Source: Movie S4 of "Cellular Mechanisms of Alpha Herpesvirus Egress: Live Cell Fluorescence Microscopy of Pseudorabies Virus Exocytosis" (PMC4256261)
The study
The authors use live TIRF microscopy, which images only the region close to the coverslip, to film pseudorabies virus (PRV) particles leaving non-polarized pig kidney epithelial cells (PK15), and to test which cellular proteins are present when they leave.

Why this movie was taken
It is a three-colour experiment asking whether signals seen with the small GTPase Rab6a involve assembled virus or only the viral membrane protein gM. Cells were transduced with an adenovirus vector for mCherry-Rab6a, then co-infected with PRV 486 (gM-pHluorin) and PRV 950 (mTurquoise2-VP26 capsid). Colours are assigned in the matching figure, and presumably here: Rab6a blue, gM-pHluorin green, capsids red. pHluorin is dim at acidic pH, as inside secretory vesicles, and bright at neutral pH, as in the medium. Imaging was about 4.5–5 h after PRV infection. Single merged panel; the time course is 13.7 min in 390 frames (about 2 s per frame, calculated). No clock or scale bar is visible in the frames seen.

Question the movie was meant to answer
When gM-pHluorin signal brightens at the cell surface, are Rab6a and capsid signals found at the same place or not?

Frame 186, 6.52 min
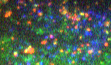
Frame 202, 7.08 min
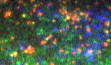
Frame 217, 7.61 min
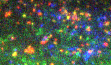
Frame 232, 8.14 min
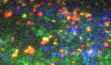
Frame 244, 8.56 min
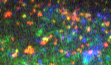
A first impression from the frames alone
A large Rab6a mass builds around a retained particle, condenses, then disperses without fusing overall. Frames: from about 6.5 min Rab6a surrounds this particle. It becomes a broad patch by 8.2-8.6 min, is dense by 10.6-11.3 min, and thins by about 13.3 min. gM overlaps it briefly near 8.56 min but otherwise stays low. An earlier Rab6a mass at about 5.1-6.3 min was higher on the right side, and a compact, partly ring-like one lies elsewhere at 13.70 min. These appear to be successive assemblies at different places, which the notes treated almost as one structure. Known: Rab6 carriers can be captured at cortical ELKS-containing sites. Inference: options are a pool of tethered carriers, Golgi-derived membrane moving into the illuminated layer, or Rab6a overexpression. Low gM could mean acidic lumens or simply little gM cargo.

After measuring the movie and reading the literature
Drifting Rab6a mass passes a fixed virus
In one cell, a large patch of Rab6a-labelled material, probably part of the Golgi, was present from the start of filming, shifted across a stationary virus particle while brightening, and moved on, so it was not built around that particle.

This is one Rab6a mass in one cell, with no Golgi, ELKS or LL5beta marker, no depth series and no uninfected control. What the mass is therefore cannot be tested here; where it is and when can.

Rab6a marks the Golgi, trans-Golgi network and vesicles leaving them. The first reader saw a Rab6a mass build around a retained particle from 6.5 min, condense and disperse. The mass is real, but it did not begin there or then. A large Rab6a component lies to the particle's right in 37 of 37 independent time blocks before frame 186, and 77 of 77 successive block pairs overlap strongly. Its centre then shifts down and left past the particle (1.7 px away at frame 216) and later back to the right, uncovering the particle by about frame 345, while capsids stay fixed within about a third of a pixel. The particle is covered in 38 of 78 blocks, including four brief earlier contacts. Spots without a particle become brighter than the particle's own position. The overlap looks incidental.

Part of the first account survives. The new site gains about three times what the old one loses, and their changes are uncorrelated. So the mass truly brightens, by growth, recruitment or moving closer to the coverslip; edge sharpness did not tell these apart. Intensities are saturated and clipped by the frame edge. The upper-right mass is a second, coexisting body and the late compact one a third, so "successive assemblies" fits those, not the persistent lower mass.

Its halo, angular outline and tapering extensions suggest a Golgi or trans-Golgi element; this is inference, about 60%. A shifting cluster of docked carriers is the main rival, about 30%, helped by the growth and weakened by the moving centre. Within the mass, 0 of 36 gM jumps occurred at frames 186-390 against 1.55 expected by area, too few to show anything either way. The gM overlap near frame 244 is slight.

The only other Rab6a clip (in S3) has a broad Rab6a area that does not move. The source's text passages and Figure 4 do not mention this mass, nor do Figures 2, 5, 6 and 7. The nearest paper opened, PMC11406995, already shows Rab6a in the Golgi and in clusters in uninfected cells. What remains new is one track of one mass. Most likely this is ordinary secretory-pathway anatomy; a Golgi marker with LL5beta, a wider field and uninfected cells would decide.

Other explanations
(1) Post-Golgi Rab6a carriers gathering at, and redistributing between, cortical ELKS/LL5beta sites, about 30%. For: more gain than transfer; Rab6a streaks touch the mass at frames 206 and 358; Rab6a clusters form in uninfected Vero and MRC5 cells; Fig 7 shows LL5beta patches in PK15 cells. Against: one fixed anchor does not explain a shifting centroid; no excess of gM jumps inside (0 of 36); PK15 cells are described as making much less large clustering of virus. Untested: no marker.
(2) mCherry-Rab6a overexpression changing a compartment, about 7%. No endogenous-level control; shape change and thinning argue only against a solid aggregate.
(3) Assembly nucleated by the particle, about 2%. Against: present before sustained cover, off-centre on arrival, and particle-free points (93,56) and (95,58) become brighter (192, 189) than the particle site (140).
(4) Drift, splice or display artefact, about 1%. Capsids fixed, no repeated frames, left control flat at 45-53. Published contrast adjustment and Kalman filtering limit intensity claims and smooth time.

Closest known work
Nearest, opened: PMC11406995, same laboratory, HSV-1. Same: large Rab6a-rich bodies in juxtanuclear Golgi (with Golgin97) and at the periphery, in infected and uninfected cells, seen by TIRF or oblique imaging with the same type of vector. Different: Vero/MRC5 cells; in the passages read nobody tracks one body shifting past a virus. Left as new: only the minute-scale track of one mass in one PRV-infected PK15 cell, a detail rather than a new phenomenon.
PMC5665954 (opened): Rab6 carriers leave the Golgi at its extremities and blocked fission gives Golgi-connected tubes; resembles the pointed extensions, but in uninfected HeLa cells.
PMC11023632 (opened): Rab6 as Golgi/post-Golgi marker for PRV exit from neurons.
Abstract only: PMC6605799 (Rab6 secretion hotspots), PMC7360120 and PMC10267580 (ELKS captures Rab6 vesicles), PMC4345966 (Rab6 in HSV-1), PMC11134627 (Rab6 raised by PRV in PK-15).

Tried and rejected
Rejected: stage drift, repeated or spliced frames, global brightness change, particle-centred assembly. Inconclusive: fusion excess or deficit in the mass (0 of 36); change of depth by edge sharpness (no trend). Came out against my reading: signal transfer from old to new site (r=0.03, gain about three times loss) and lack of motion in the one other Rab6a clip. The first tracker and overlap used smoothed frames, so they were replaced by independent blocks with a distant-pair comparison; the distant pairs are a weak null because the structure stays in one region. The particle at (99,51) gives no clean passage order (plateau, maximum 258). A search for Golgi fragments in TIRF found nothing direct.

